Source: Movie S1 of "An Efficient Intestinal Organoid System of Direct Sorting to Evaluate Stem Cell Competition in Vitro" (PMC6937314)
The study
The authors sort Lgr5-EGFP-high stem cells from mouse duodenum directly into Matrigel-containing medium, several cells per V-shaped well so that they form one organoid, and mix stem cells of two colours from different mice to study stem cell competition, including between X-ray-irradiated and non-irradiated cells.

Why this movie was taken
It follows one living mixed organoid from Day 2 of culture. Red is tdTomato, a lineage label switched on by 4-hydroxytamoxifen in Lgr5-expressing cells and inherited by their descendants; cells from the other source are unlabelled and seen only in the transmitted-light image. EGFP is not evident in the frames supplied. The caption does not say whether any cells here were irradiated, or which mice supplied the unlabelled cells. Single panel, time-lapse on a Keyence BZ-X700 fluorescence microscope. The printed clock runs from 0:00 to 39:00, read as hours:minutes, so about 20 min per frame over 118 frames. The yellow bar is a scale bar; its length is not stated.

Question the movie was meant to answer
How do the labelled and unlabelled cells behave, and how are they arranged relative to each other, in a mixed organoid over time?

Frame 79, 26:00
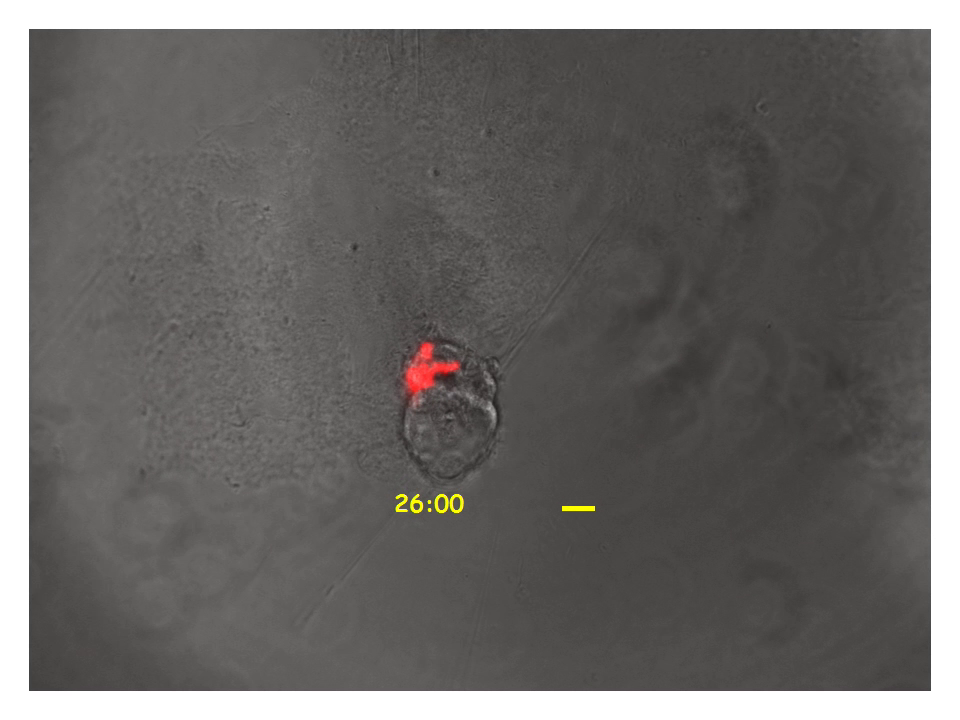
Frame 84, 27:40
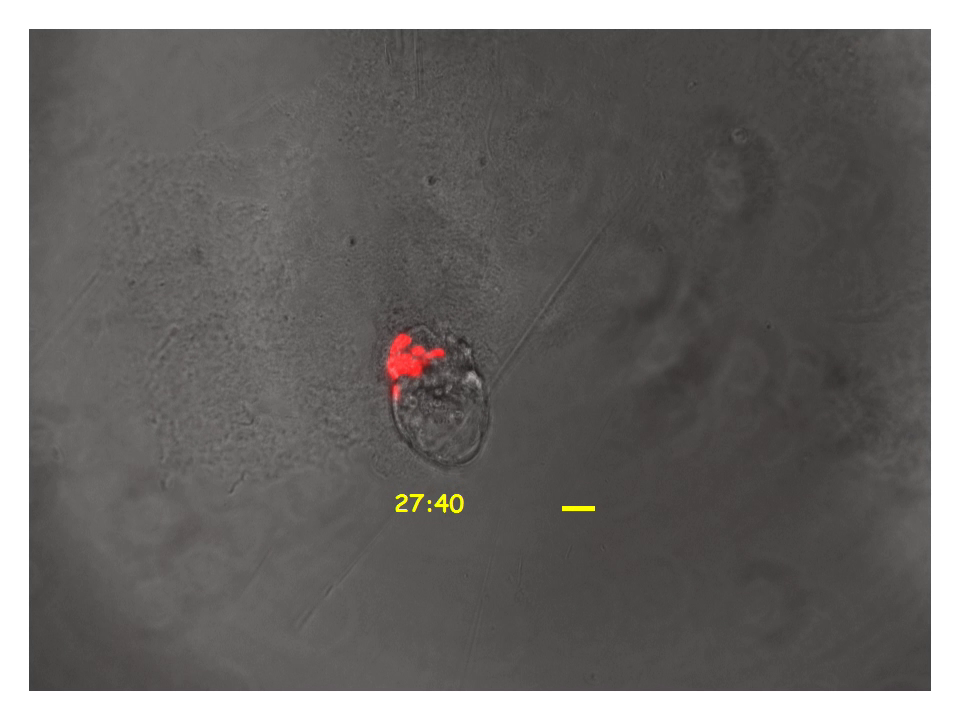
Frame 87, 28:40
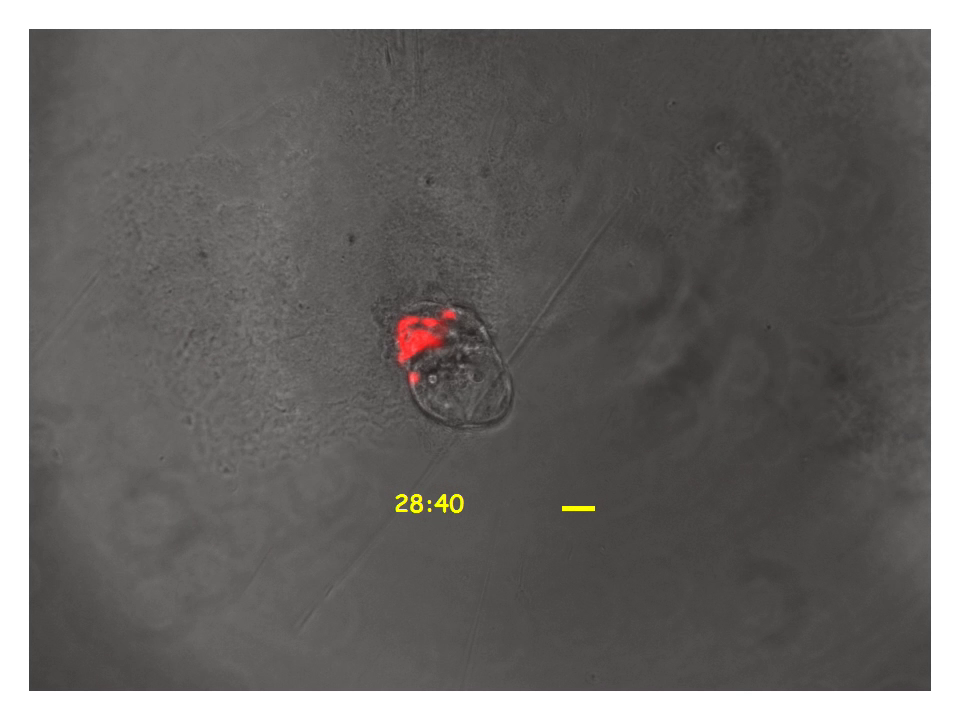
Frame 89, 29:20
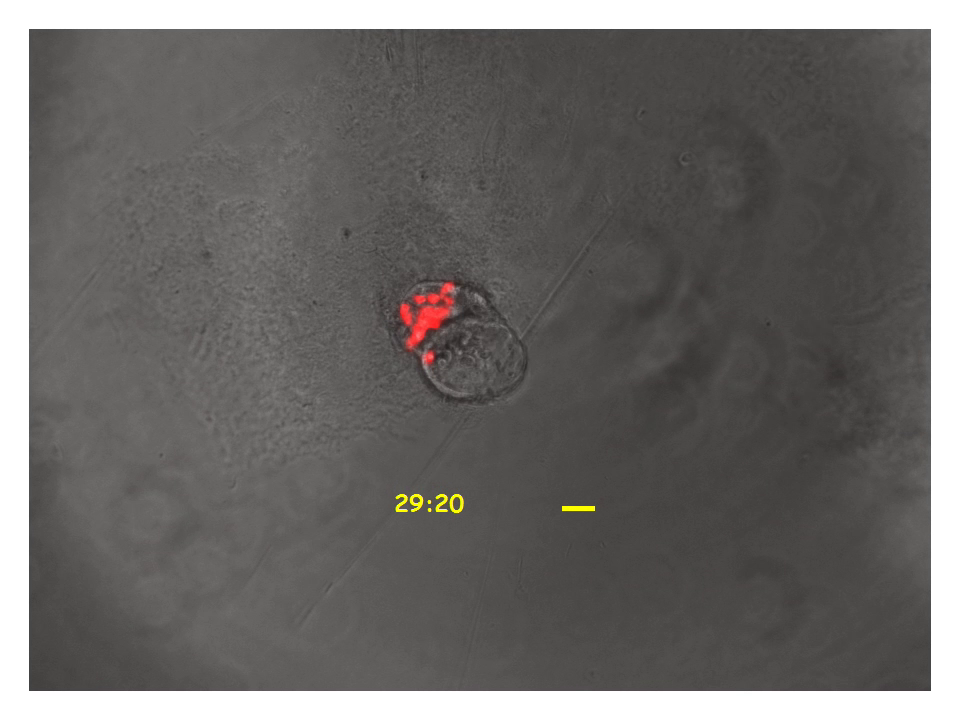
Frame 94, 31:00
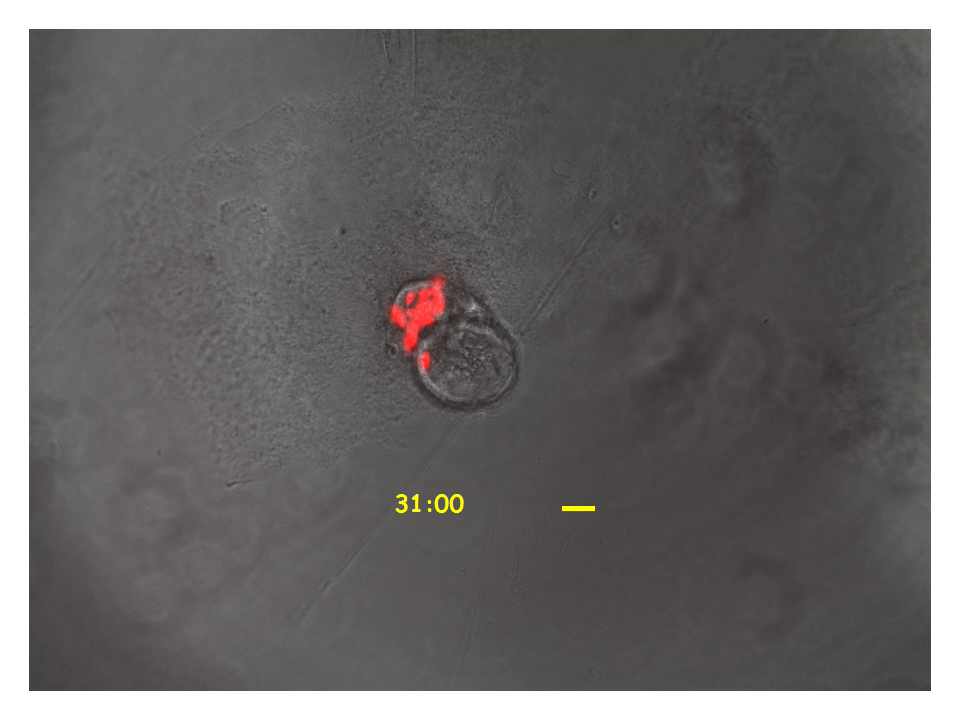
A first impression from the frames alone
Burst of whole-organoid movement roughly parallel to a straight linear feature, after the lobe touching it is lost. Frames: from 0:00 to about 25:20 the ring-shaped unlabelled lobe sits at the point where a straight line reaches the organoid. At 26:00 the lobe is no longer distinct and only a small knob remains at the line. The organoid then travels about half its width between roughly 27:40 and 29:20, after slow creep the other way, and stops by about 30:00. The path is within roughly 10-15 degrees of the line by eye, and the line can be seen through the cyst and beyond it at 28:40. Established: whole organoids can rotate and drift in Matrigel (chick cultures, cited in the notes). Inference: the lobe may have been an adhesive anchor on a scratch or fibre. Its loss could free the organoid, which then slides along the feature by contact guidance or by release of stored tension. The notes describe the travel but not the line, the direction or the possible lost anchor.

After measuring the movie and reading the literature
Organoid lurches while gel beside it shifts
One mixed intestinal organoid made a single two-hour lurch and turn just as the soft gel on one side of it slid toward it, and the straight line it seemed to follow looks like a fixed mark that it crossed; what caused the lurch is untested.

What cannot be tested comes first: there is one burst in one organoid, no other movie, no depth information and a frame only every 20 minutes. Cause is therefore open.

A mixed mouse intestinal organoid creeps leftward, then within two hours shifts and turns. The first reader proposed that a lobe had anchored it to a straight line, and that losing the lobe let it slide along that line.

The lurch is real. Relative to the well, which does not move during these frames, the organoid travels 45 px over frames 84-90, about 1.4 scale bars, and turns 22 degrees. Its net heading is 60-65 degrees against 53.5 for the line. This is weak support for guidance: the heading sweeps from leftward through upward to up-right, and just before the burst the organoid moved 21 px across the line and under 1 px along it. Five of 17 moving two-hour windows lie within 15 degrees of the line, but four are this burst and the fifth is a small late move.

The line fits a mark on the well. It is static, at least 547 px long, continues beyond the organoid, and has similar marks nearby. The lobe opens and merges into the body, and its remaining knob travels along.

The unexpected finding is the gel. The granular layer at lower left, nearly still until frame 83, slides rightward up to 18 px per frame exactly when the organoid is fastest, as far at 200 px as close by. A sideways pull or push low on the organoid would suit its turn.

Several measurements forbid the simple claim that gel carried the organoid. The organoid had already moved 16 px left and 8 px up while the gel was still. During the burst it rose 41 px, the gel 16. Afterwards the gel moved 25 px more and the organoid did not follow. Outside the burst, their speeds barely correlate (0.20, 50 steps).

The best account is that the line is incidental (about 80%) and that organoid and part of the gel shifted together in this one event. Perhaps the organoid's own movement came first and the gel then let go, about 50%; this is inference. A disturbance from outside is not excluded.

The paper says only that cells 'moved for growth' here, and elsewhere blames medium addition for one rotated organoid. Migrating and rotating intestinal organoids in soft Matrigel are already published. This is a modest case of a known kind. Beads, faster imaging in depth, replicates and a contractility block would decide the cause.

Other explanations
1. Contact guidance along the line (about 7%). For: burst heading within about 11 deg; a small late move also has heading 51 deg. Against: heading sweeps through the line's direction; the move just before was across it; the organoid already lay over the line; organoid contact with the line is not shown.
2. Lobe as anchor on the line, its loss freeing the organoid (about 10%). For: lobe merges at about 26:00, and the organoid does speed up in 79-83, soon after; faint strands near the line at frames 74-80. Against: that first motion is away from the line; line does not end at the lobe; lobe merges, and its knob moves with the organoid; fast phase follows 1 h 40 min later with gel moving on the other side. Load on the strands is untested.
3. Autonomous crawling with gel merely dragged (about 25%, part of the 50% above). For: organoid starts first; published in chick organoids. Against: gel displacement does not fall with distance and exceeds the organoid's rightward step.
4. Gel slip as sole carrier (about 15%). For: timing, uniform gel motion. Against: the four counter-measurements in a check.
5. Medium addition or knock (about 12%). For: paper adds medium every 3-4 days and says it rotated one organoid. Against: movement graded over about six frames and upper-left texture nearly still.
6. Stage drift or splice (<2%): well texture and line hold still.

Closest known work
Nearest: PMC6514079 (opened): chick embryo intestinal organoids in Matrigel; about 10% migrate at 10-20 um/h, most others rotate, many fuse; softer gel favours movement. Same: a whole intestinal organoid moving and turning in soft Matrigel. Differs: chick, 50% Matrigel, myofibroblasts, no gel tracking in the parts read. Left as new: one mouse example, with one side of the gel shifting during the burst.
PMC6414652 (opened): single cells stretch fibrous matrix; adhesion failure gives recoil and rapid translocation. Same: matrix and cell body jump together. Differs: single cells, engineered fibres, causal tests done.
Not opened, abstract openings only: PMC10903482, mammary organoid cell flow in collagen; PMC7192581, tumour spheroids contracting collagen.

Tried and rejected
My first draft said the gel and organoid were coupled and that gel carriage met the reader's refutation; a check does not support that outside the burst (speed r = 0.20, n = 50), so it is narrowed. Automatic outlines leaked into gel texture and timestamp; rigid texture fitting replaced them, though the organoid also deforms (fit correlation 0.61-0.71 during most of the burst). First particle tracking lost blocks in the burst; repeated with wider search and a control. Two registration windows without usable texture were dropped. Summed single-frame gel steps overstate later motion: 53.5 px over 91-118 against 25 px measured directly for 91-109 and 18 px for 113-118. Searches on groove guidance, rupture, V-wells and gel peeling gave no closer match in the titles and abstracts returned.

